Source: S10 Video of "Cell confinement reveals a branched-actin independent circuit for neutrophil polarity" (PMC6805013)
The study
The authors use human neutrophil-like cells (differentiated HL-60) and CRISPR knockouts of branched-actin regulators, combined with mechanical perturbations, to ask how cells organise protrusion and polarity in different environments.

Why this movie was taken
To follow Rac activity and the cell edge together at high time resolution in confined cells. The cells are WAVE-null (HEM1 knockout, which removes the WAVE complex), plated on fibronectin-coated glass and squeezed under a PDMS device (chamber height below 5 µm for the standard confinement). The medium contains 10 µM caged chemoattractant (fMLP), released by UV light; when it was released relative to this clip is not stated. Grey signal is PakPBD-mCitrine, a biosensor that binds active Rac; it also gives a diffuse cytosolic background. Single panel, one confocal plane per frame. The printed clock runs from 0 to 300 s over 301 frames, about 1 s apart. Scale bar 10 µm.

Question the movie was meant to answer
How does the edge of these confined cells move over time, and how is the biosensor signal distributed relative to that movement?

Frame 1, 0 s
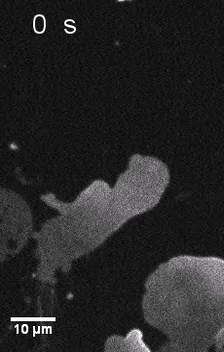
These are neutrophil-like HL-60 cells flattened between fibronectin-coated glass and PDMS. In a normal neutrophil, fMLP receptors activate Rac at the front, Rac activates the WAVE complex, and WAVE drives Arp2/3 to build the branched actin of a lamellipodium, while myosin contracts the rear. Here HEM1 loss removes WAVE, so the pathway is cut just below Rac. The movie tests how the edge moves without that link, and whether active Rac, reported by PakPBD, still concentrates where it moves.

The elongated cell already looks polarised. It has a broad, blunt lobe at one end and a second lobe on its flank, while the opposite end is narrow and ragged, with faint strands trailing on the glass that are probably retraction fibres. PakPBD is somewhat stronger in the lobed half than in the tail, but mostly diffuse. The large rounded neighbour shows a clearer bias, with signal enriched along one side of its margin, and a partly visible cell has a bright lobe. This suggests that Rac can be locally active without WAVE, although unbound sensor and local cell thickness also contribute to brightness. Which edges are advancing cannot be judged from one frame.

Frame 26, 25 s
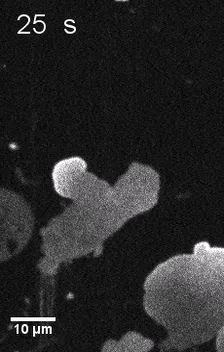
The elongated cell moves its front to the flank lobe, and without WAVE it does so in a burst. PakPBD is already modestly enriched on that lobe at 4 to 8 s; by 12 s a narrow finger has shot out, roughly 1 µm/s at first. It then slows and swells into a rounded head with a sharp sensor-rich rim. Such speed and rounding suggest a pressure-driven bleb, with myosin squeezing cytoplasm through weakened cortex, although actin is not visible here. Active Rac probably marks or helps select the site, but organelle-free cytoplasm and greater thickness could add brightness.

The blunt end, which looked like the front earlier, now draws back about 2 µm and dims, despite a brief flare at one corner near 21 s. The thin side projection is reabsorbed, while a small bleb on the opposite flank brightens, then fades. The large neighbour also pushes out a bleb from its PakPBD-rich margin by 25 s, whereas the partly visible cell's bright lobe loses its enrichment.

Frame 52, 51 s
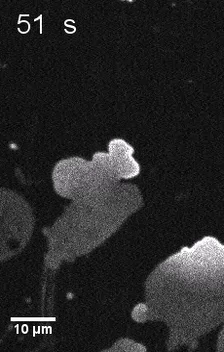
The elongated cell keeps its new front by chaining blebs, and active Rac moves with them. The first head stops expanding at about its 25 s outline and dims. Meanwhile the adjoining edge, toward the old front, swells at 29 to 34 s, squares off by 38 s, shoots out a small finger at 42 s, and widens into a sharp-rimmed, two-lobed protrusion by 51 s. This side-to-side relay covers roughly 12 µm. Cortex probably reassembles under each stalled bleb, so pressure breaks out at the weaker cortex beside it; F-actin labelling of a similarly confined WAVE-null cell in this study shows new lobes with a faint outer actin line that strengthens within 10 to 20 s.

The head's dimming at nearly constant area weakens the idea that organelle-free cytoplasm explains the brightness; active Rac more likely peaks where the edge is newly moving. The old front retracts another 3 to 4 µm and dims, consistent with competition between fronts, while the tail draws in about 2 µm, so contraction may also contribute.

The large neighbour absorbs its bleb into a broad PakPBD-rich cap, yet also extrudes a round bleb from its dimmer flank after 38 s. That bleb lacks a bright rim, so strong Rac enrichment is not needed for every bleb.

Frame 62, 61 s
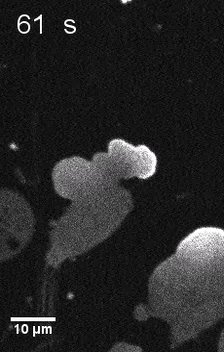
The elongated cell's leading protrusion keeps renewing itself from its own sensor-rich edge. The gap between its two lobes fills by 54 s as a small bump breaks out there, and from 53 to 58 s the tip gains about 3 µm, roughly 0.6 µm/s. Forward motion then nearly stops, and the tip swells sideways into a rounded head by 61 s. Pressure probably keeps escaping through weak cortex beside each stalled patch.

Active Rac, as reported by PakPBD, stays brightest on this newest tip, while the interior and base behind it dim and the first bleb stays still. The old front gives up another 2 µm, as expected if it is losing the competition.

The large neighbour merges two small PakPBD-rich blebs into one smooth cap by 58 s, which then barely advances yet keeps its bright rim. Rac signal can therefore outlast edge movement by at least a few seconds. Its rear and near flank draw in about 1 µm, and its flank bleb dims, shrinks and crumples, probably pulled in by a reassembled actomyosin cortex.

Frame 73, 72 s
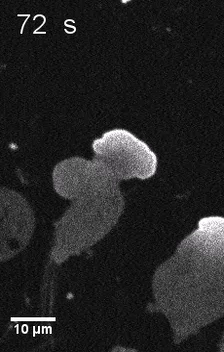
The elongated cell's leading protrusion turns its bleb relay back on itself. New edge fills the cleft between the two lobes by 63 s, peaks about 2 µm further out by 66 s, then curls as a small hook toward the first bleb at 68 to 72 s, gaining 3 to 4 µm sideways. The two lobes become one broad, sharp-rimmed cap. Its far tip does not advance, probably because cortex has reassembled there and pressure escapes at weaker neighbouring edge.

PakPBD reaches each new stretch of edge, yet the stalled tip also keeps a bright rim for about 11 s while the protrusion's interior dims. Active Rac therefore marks recent as well as current protrusion. The body behind shortens: the old front gives up another 2 µm and the tail about 1 µm, consistent with rear contraction feeding the front.

The large neighbour's cap stays nearly still until 66 s, then launches a bright new bleb from its margin by 70 s. The cap beneath it dims, suggesting Rac activity is refocusing. Its flank bleb is almost fully reabsorbed.

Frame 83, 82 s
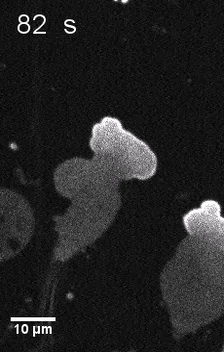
The elongated cell redirects its bleb relay outward: the hook that had curled toward the first bleb sends a small finger forward at 75 to 77 s. The notch beside it fills by 79 s, and another bud breaks out next to that patch at 80 s and rounds up by 82 s. This corner gains about 3 µm, so the hook was a brief sideways step rather than a reversal.

The large neighbour goes through the same sequence almost in parallel. Its new bleb sends out a finger at 75 s, fills into a smooth cap by 79 s, then buds a round bleb at 80 to 82 s, so stepwise renewal is not one cell's quirk. Pressure probably moves to weaker cortex after each stall.

PakPBD is strongest on these newest edges, while the neighbour's cap base dims. The elongated cell's far tip, nearly still since 61 s, retains a rim, so Rac activity may outlast motion by about 20 s. The neighbour's flank draws in 1 to 2 µm and the elongated cell's tail slightly less, consistent with contraction.

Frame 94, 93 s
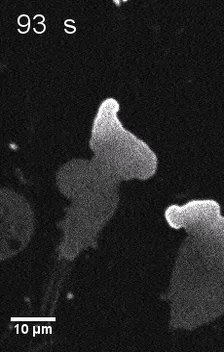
Both cells focus protrusion onto ever smaller patches of their active fronts, and PakPBD stays strongest there. In the elongated cell, the bud's notches fill by 84 s and a small finger breaks out at 86 s. It widens, then extends into a tapered horn that buds sideways by 93 s. The tip gains about 4 µm, half of it after 89 s at roughly 0.5 µm/s. The bulbous ends fit pressure-driven blebs, but the smoother taper leaves room for some WAVE-independent actin polymerisation, which this sensor cannot show.

The neighbour's bud is absorbed by 84 s. Its forward edge then stalls while a bright side tongue curls out about 4 µm and rounds into a bleb, so its steps need not go forward.

The elongated cell's far tip, stalled since 61 s, has a weaker rim by 93 s, suggesting Rac activity there is slowly decaying. The neighbour's flank and tail retract 2 to 3 µm, leaving a small tag on the flank that is probably still attached, as contraction would produce.

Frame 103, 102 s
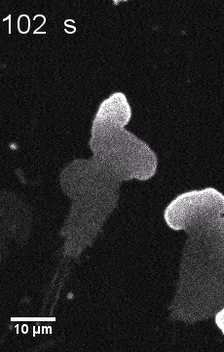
Both cells keep their fronts moving by sideways budding followed by filling, and active Rac narrows onto the newest head. In the elongated cell, the horn's side bud merges by 96 s and a second bud rounds up beside it at 98 s. The notch closes by 100 s, widening the head about 2.5 µm, and only then does a finger extend forward roughly 1 µm. PakPBD stays high in this head while the protrusion behind dims.

The neighbour's side bleb, which looked like a detour, instead swells forward over the stalled cap by 98 s. A bud at the far shoulder at 99 s joins it, leaving a smooth, sensor-rich front about 2.5 µm further out. Its rear draws in about 2 µm and the flank tag disappears, probably because contraction detached it.

The partly visible round cell loses most of its signal within seconds without shrinking, probably because it ruptured and leaked sensor. Another cell's PakPBD-rich lobe arrives behind the neighbour.

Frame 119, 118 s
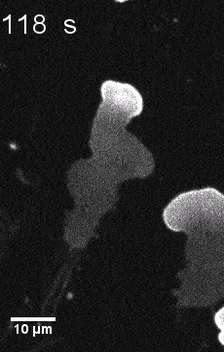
The elongated cell steers by alternating bleb sites around one Rac-active head, while the last rival front switches off. A bud leans toward the far-tip side at 105 to 107 s, rounds up by 110 s and swells outward by 113 s. A second bud then breaks out at the opposite shoulder at 115 s and widens, leaving a blunt two-cornered head about 2.5 µm further out by 118 s. PakPBD intensifies in this head while its neck dims.

The far tip loses its remaining rim by about 113 s and draws in slightly, consistent with losing a competition for Rac activity. Time since stalling may not be the whole explanation: the neighbour's sole visible cap also barely moves here, yet keeps its bright rim for 16 s.

The elongated cell's tail retracts about 2 µm and the neighbour's rear 3 to 4 µm, both with ragged margins, probably as contraction pulls against lingering adhesions. Rear contraction therefore need not advance the visible front immediately, though part of the neighbour lies out of view.

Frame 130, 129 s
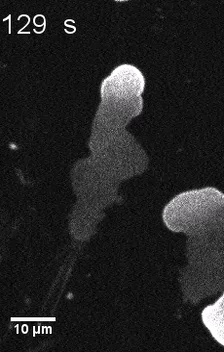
The elongated cell commits its front to one shoulder after another, and active Rac follows the newest bud. A bud rounds up at the corner away from the far tip by 120 s, then broadens without advancing until 122 s. A second breaks out beside it, pushes ahead at up to about 0.7 µm/s until 125 s, leans toward the far-tip side at 127 s and rounds into a smooth head by 129 s. The tip gains about 3.5 µm. The opposite shoulder, swelling at 118 s, stalls and loses most of its interior PakPBD within about 10 s, keeping only a thin rim.

The neighbour's cap stays still and now dims inside and at its rim, some 25 s after its last advance. Its persistence was therefore temporary, probably slow Rac decay, though a rival front out of view could contribute.

The elongated cell's tail retracts about 2 µm and its side lobes about 1 µm, consistent with rear contraction. The cell behind the neighbour merges two bright lobes into one and advances about 3 µm.

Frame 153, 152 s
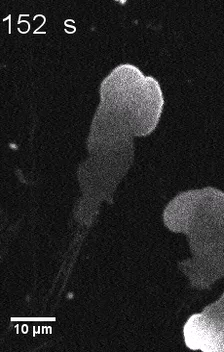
The elongated cell stops advancing at its tip and widens instead, as protrusion sweeps along one flank and back. From 129 to 137 s, PakPBD-rich edge spreads rearward about 6 µm into a hook, whose notch largely fills by 140 s. A bud rounds up near the hook's end at 144 s, then its swollen margin runs back toward the tip at roughly 1 µm/s, forming a 4 µm-wide side lobe by 152 s. Pressure probably breaks out beside each stalled patch, so the relay can reverse.

That bud starts only moderately bright and gains a sharp rim as it spreads, while the former head dims: Rac activity follows the moving edge but need not peak beforehand. The dim lobe on the same flank and the tail each draw in about 3 µm, consistent with contraction supplying the swelling.

The neighbour's stalled cap loses most of its enrichment as its rear retracts 3 µm. The cell behind concentrates PakPBD in a rounded lobe that advances about 4 µm after 144 s.

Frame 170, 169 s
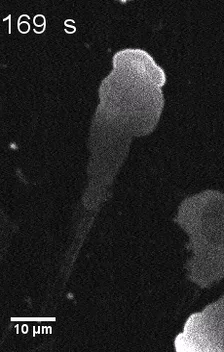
The elongated cell turns its rearward sweep back into forward movement. By 155 s the side lobe's swollen margin reaches the old tip, and by 158 s it overruns it. A small bud breaks out at the far shoulder at 160 s and fills into a rounded head by 163 s, about 3 µm ahead of the old tip. Advance then stops, and edge spreads sideways and slightly back at about 0.7 µm/s, forming a new shoulder bud by 169 s. Pressure probably again escapes beside each stalled patch.

PakPBD forms a sharp rim on this head, while the side lobe stays in place but loses its rim within about 10 s, so active Rac again tracks recent movement.

The tail body retracts about 4 µm, its spur disappears and its trailing strands converge, probably as contraction frees adhesions.

The neighbour's dim cap now retracts about 3 µm, leaving a small point. Loss of Rac signal thus preceded this front's retreat. The cell behind starts a new PakPBD-rich bud.

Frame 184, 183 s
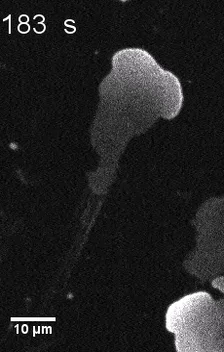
The elongated cell turns its front sideways again by reigniting a stretch of flank that had switched off. From 169 to 176 s the shoulder bud's PakPBD-rich edge runs rearward at roughly 1 µm/s, covering the dim side lobe's outer edge. A bud breaks out at the end of this sweep at 178 s, rounds up by 181 s, then spreads back toward the tip, leaving a sharp-rimmed lobe about 4 µm further out. Any Rac or cortical refractory period is therefore probably short.

The tip, stalled since 163 s, still keeps a rim, again showing persistence. The rest of the dim lobe draws in, and the tail body narrows and retracts 3 to 4 µm, leaving strands behind, consistent with contraction feeding the side lobe.

The neighbour's former cap retracts about 4 µm, while its rear bulges roughly 1 µm without PakPBD enrichment, perhaps from pressure alone. The brighter cell behind advances about 5 µm, repeatedly budding and filling. A separate bright lobe appears between them at 181 s; its parent cell is unclear.

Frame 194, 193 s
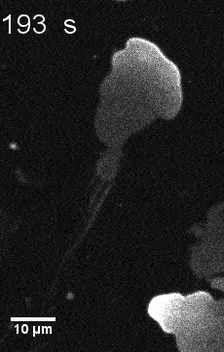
The elongated cell turns its side protrusion forward again as the active edge runs back up the flank to the tip. A bud rounds up on the side lobe's tip-facing corner by 185 s and fills the cleft by 188 s. Another breaks out beside the stalled tip at 190 s, then widens into a head about 2.5 µm ahead by 193 s. This wave covers roughly 10 µm at about 1 µm/s, probably because pressure keeps finding weaker cortex beside each new patch.

PakPBD follows it: the new head has the brightest rim, while the side lobe's rear end dims without retracting. The tail bulb draws in 3 to 4 µm and its strands converge, consistent with contraction.

The brighter cell behind the neighbour pushes out a PakPBD-rich tongue, which rounds up at 191 s and broadens by 193 s, gaining about 4 µm. The dim neighbour's edge retracts about 2 µm around a small rounded tag, perhaps a lingering attachment or a Rac-poor bleb. Its slight rear bulge has reversed.

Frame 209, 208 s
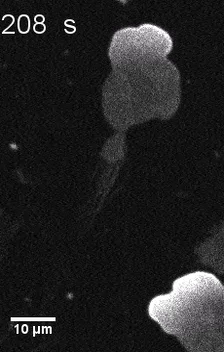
The elongated cell concentrates active Rac in one forward head and shuts down the long flank front it used moments earlier. The tip gains about 2 µm by 200 s, then stalls while the head widens about 4 µm toward the side lobe by 203 s. A bud rounds up at that shoulder at 206 s and fills by 208 s, renewing slight advance. Pressure probably again escapes through weaker cortex beside the stalled tip.

The side lobe loses its PakPBD rim by about 203 s yet barely moves, so losing Rac activity does not cause immediate retraction. The rear body and tail bulb draw in 3 to 4 µm, consistent with contraction supplying the head.

The brighter cell repeats the cycle: its notch fills, its edge smooths, and a bud after 203 s carries that shoulder about 4 µm forward overall. Its stalled tongue stays bright for 15 s, so persistence varies, although abundant sensor could hide decay. The dim neighbour keeps retreating with a ragged margin.

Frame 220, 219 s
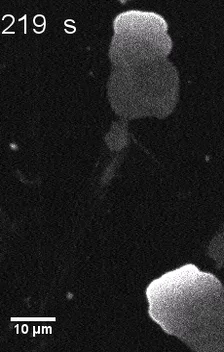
Both active cells now run the same back-and-forth cycle: protruding edge sweeps to one shoulder, buds there, then turns and travels back across the front. In the elongated cell, the edge shifts to the shoulder opposite the 206 s bud by 212 s. A bud rounds up there at 214 s and spreads back at about 1.3 µm/s, capping most of the head about 3 µm ahead by 219 s. The brighter cell fills its notch by 210 s, buds at the corner by 214 s, then sends a swelling back about 7 µm. This resembles circus blebbing in other cells, where cortex probably reforms on one side while membrane peels away beside it. A travelling Rac or actin wave remains possible.

PakPBD follows the returning edge. The brighter cell's tongue loses interior signal by 214 s, so its earlier persistence was temporary.

The elongated cell's tail bulb draws in 2 to 3 µm and a thin side strand becomes visible, probably a stretched retraction fibre. The dim neighbour keeps retreating.

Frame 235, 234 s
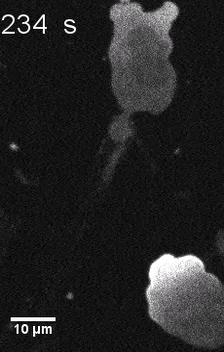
The elongated cell splits its front into two horns, whereas the brighter cell keeps a single relay. In the elongated cell, a PakPBD-rich bud at one corner shoots out about 3 µm by 226 s and rounds up. A second bud breaks out farther along by 229 s, and the edge between them barely moves and loses its bright rim. This second horn closes a gap of about 2 µm to a small bright body at the edge of view, probably debris or part of another cell, reaches it by 230 s, and then only widens toward the opposite corner. Pressure probably found two weak sites around re-formed cortex, but an obstacle ahead may also have shaped the split. Sensor signal favours the first horn at 224 to 226 s, but both are only moderately bright by 234 s, so active Rac has not yet picked a winner.

The brighter cell rounds up a bleb at its far shoulder by 224 s, then sweeps edge sideways at about 1.3 µm/s until 229 s. It buds at that end by 232 s and starts back, strengthening the turn-around pattern.

A PakPBD-poor oval, probably the elongated cell's nucleus, now lies close behind its front and may exaggerate the front-to-body contrast. Its tail bulb draws in about 2 µm.

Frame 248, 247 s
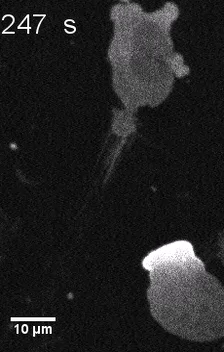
The elongated cell stops extending both horns and protrudes from its flank instead, so neither competitor wins here. Both horns stay put and dim; the one touching the bright body at the edge of view may be blocked, but the other stalls beside open space, so obstruction alone does not explain the stop. At 236 s a small bud breaks out beside the nucleus, where PakPBD was not enriched; it rounds up by 243 s and buds again toward the tail, reaching about 4 µm. Pressure probably escaped through locally weak cortex. The bleb is brighter than the body but lacks a sharp rim, so local Rac activation may follow rather than select this site. Its rear draws in 1 to 2 µm and the tail strand thins, consistent with contraction.

The brighter cell completes its turn-around cycle: edge reaches one shoulder by 238 s, buds there at 240 s, then runs about 7 µm back at roughly 1 µm/s and bulges past the opposite shoulder by 247 s. Half a cycle takes about 7 to 8 s. PakPBD concentrates in this new cap while the base dims within a few seconds, faster than at many stalled edges, suggesting that a fresh front hastens loss of older Rac activity.

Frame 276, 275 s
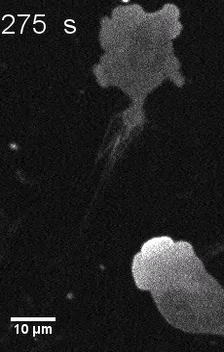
The brighter cell's turn-around relay stalls, then restarts at the middle of its front. The protruding edge first runs rearward along one shoulder, buds by 252 s and swells into a side lobe about 3 µm out by 256 to 261 s. Nothing then advances for roughly 10 s, so the 7 to 8 s half-cycle is not a fixed clock. During the stall, PakPBD dims inside the cap. A rim sharpens on the old tip by 270 to 271 s, but the bud breaks out at 272 s about 6 µm away, in the notch beside the side lobe, where the signal had not risen. The bud brightens only as it swells toward the tip, by 275 s, while the tip's own rim fades. Rac reactivation therefore precedes the restart without marking its site; a weak or concave stretch of cortex probably does. The rear draws in 2 to 3 µm.

The elongated cell still has no single front. Dim blebs step down the flank opposite the stalled finger, at 252, 261 and 270 s, needing little Rac enrichment. The horn facing open space brightens from 252 to 261 s yet barely moves, so active Rac is not sufficient for protrusion. It buds slightly sideways only by 275 s, after dimming. The tail bulb shrinks and retracts about 2 µm, leaving strands.

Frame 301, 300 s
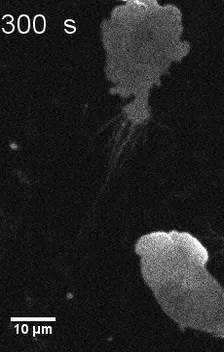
The brighter cell stalls a third way and restarts from the far side of its front. Its bud rounds up about 2 µm ahead by 279 s, spreads sideways over the old cap by 283 s, then stops, and the cap's interior dims. From about 288 s PakPBD sharpens on two stalled edges, one corner of the cap and the opposite shoulder. Neither moves: the shoulder's rim fades by 293 s and the corner's a few seconds later. A bud then breaks out at 295 s about 2 µm behind the relit shoulder, where the rim had not risen, and swells back to the cap within 4 s, gaining a bright rim. Rac activity may have primed this side, but weak cortex probably chose the exact site, and active Rac rose with the moving edge.

The elongated cell's free horn buds rearward into a side bleb by 283 s, which then dims and stalls, and a flank margin brightens until 283 s without advancing. Dim, ragged projections form beside the tail neck after 288 s, and the old finger is reabsorbed. Its front then restarts: PakPBD rises slightly in the horn beside the bright body, and from 292 s a bud fills the cleft between the horns and pushes out of view by 296 to 298 s. Very bright material there at 300 s may be this new protrusion or another cell it meets.

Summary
These confined cells, lacking the WAVE link between Rac and Arp2/3, still polarise and migrate by chaining bleb-like protrusions. A bud breaks out beside a stalled patch of edge at up to about 1 µm/s, rounds up, and the notch beside it fills. Neither actin nor myosin is labelled here, but a companion F-actin movie of a similarly confined WAVE-null cell supports blebbing: new lobes have a faint outer actin line, the old cortex persists inside, and the new line strengthens within 10 to 20 s. Pressure from myosin contraction is the likely drive, as in other blebbing cells (PMC3989058).

The elongated cell starts with two lobes. By 12 s it bursts from its flank lobe. Its former blunt front retracts and dims, and a later rival tip, stalled at 61 s, loses its rim by about 113 s. Its front then alternates shoulders and sweeps along the flank (129 to 193 s), while its rear retracts and trails strands. By 208 s its leading edge lies roughly 37 µm beyond the original flank lobe. The front splits at 229 to 234 s, as one horn reaches a bright body at the edge of view, and blebs then scatter around the cell. From 292 s a bud fills the cleft between the horns and leaves the view. The large neighbour advances until about 102 s, dims, then retreats. A brighter cell behind it repeats the budding cycle to the end.

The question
The movie answers this partly: edge movement clearly, Rac's role less so. The edge advances in discrete bursts, separated by stalls and sideways sweeps. PakPBD usually concentrates in the newest head and its rim (82, 152, 208 s). Until 220 s, edge about to advance in the elongated cell was already brighter than about four-fifths of its margin, and 3 s later was nearly its brightest part. In the brighter cell (185 to 298 s, signal partly clipped), buds tended to start from dimmer parts of the front and brighten afterwards. The match is imperfect in other ways. Stalled edges kept rims for 10 s or more (the far tip after 61 s; the neighbour's cap, 102 to 118 s), some blebs formed with little enrichment (38 to 51 s, 252 to 270 s), and some bright edges did not advance (252 to 261 s, 288 to 292 s). Active Rac therefore marks the active front and follows recent protrusion, but does not reliably pick each bud site; causality is unresolved. Without a volume marker, thickness and unbound sensor confound brightness, and total signal in the elongated cell falls by about 40%, so slow dimming may partly be bleaching.

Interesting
1. Protruding edge can sweep to one shoulder, bud, and travel back (212 to 247 s; half-cycle 7 to 8 s in the brighter cell). This could be circus-like blebbing or a Rac or actin wave. Some buds start in notches, and Dictyostelium blebs favour concave edges (PMC5532237), so local shape may help choose sites. The pattern is clear but not a fixed clock, and its mechanism is uncertain. Test: image cortical actin, membrane and myosin together, then inhibit myosin or Arp2/3.

2. Rac signal outlasts motion by variable times and seems to fade faster when a fresh front forms (238 to 247 s). Fronts may compete for Rac activators or sensor. Confidence is low to moderate. Test: ratio PakPBD to a cytosolic marker, and activate Rac optogenetically at a second site.

3. The elongated cell loses its single front between 229 and about 292 s, with its probable nucleus close behind the front and one horn against the bright body. Contact, nuclear position or fading chemoattractant could each contribute. Confidence in the loss is moderate; the free horn also stalled, and the late bud may be a new front, so confidence in any cause is low. Test: label nuclei, track isolated cells in a wider field, and repeat the uncaging.

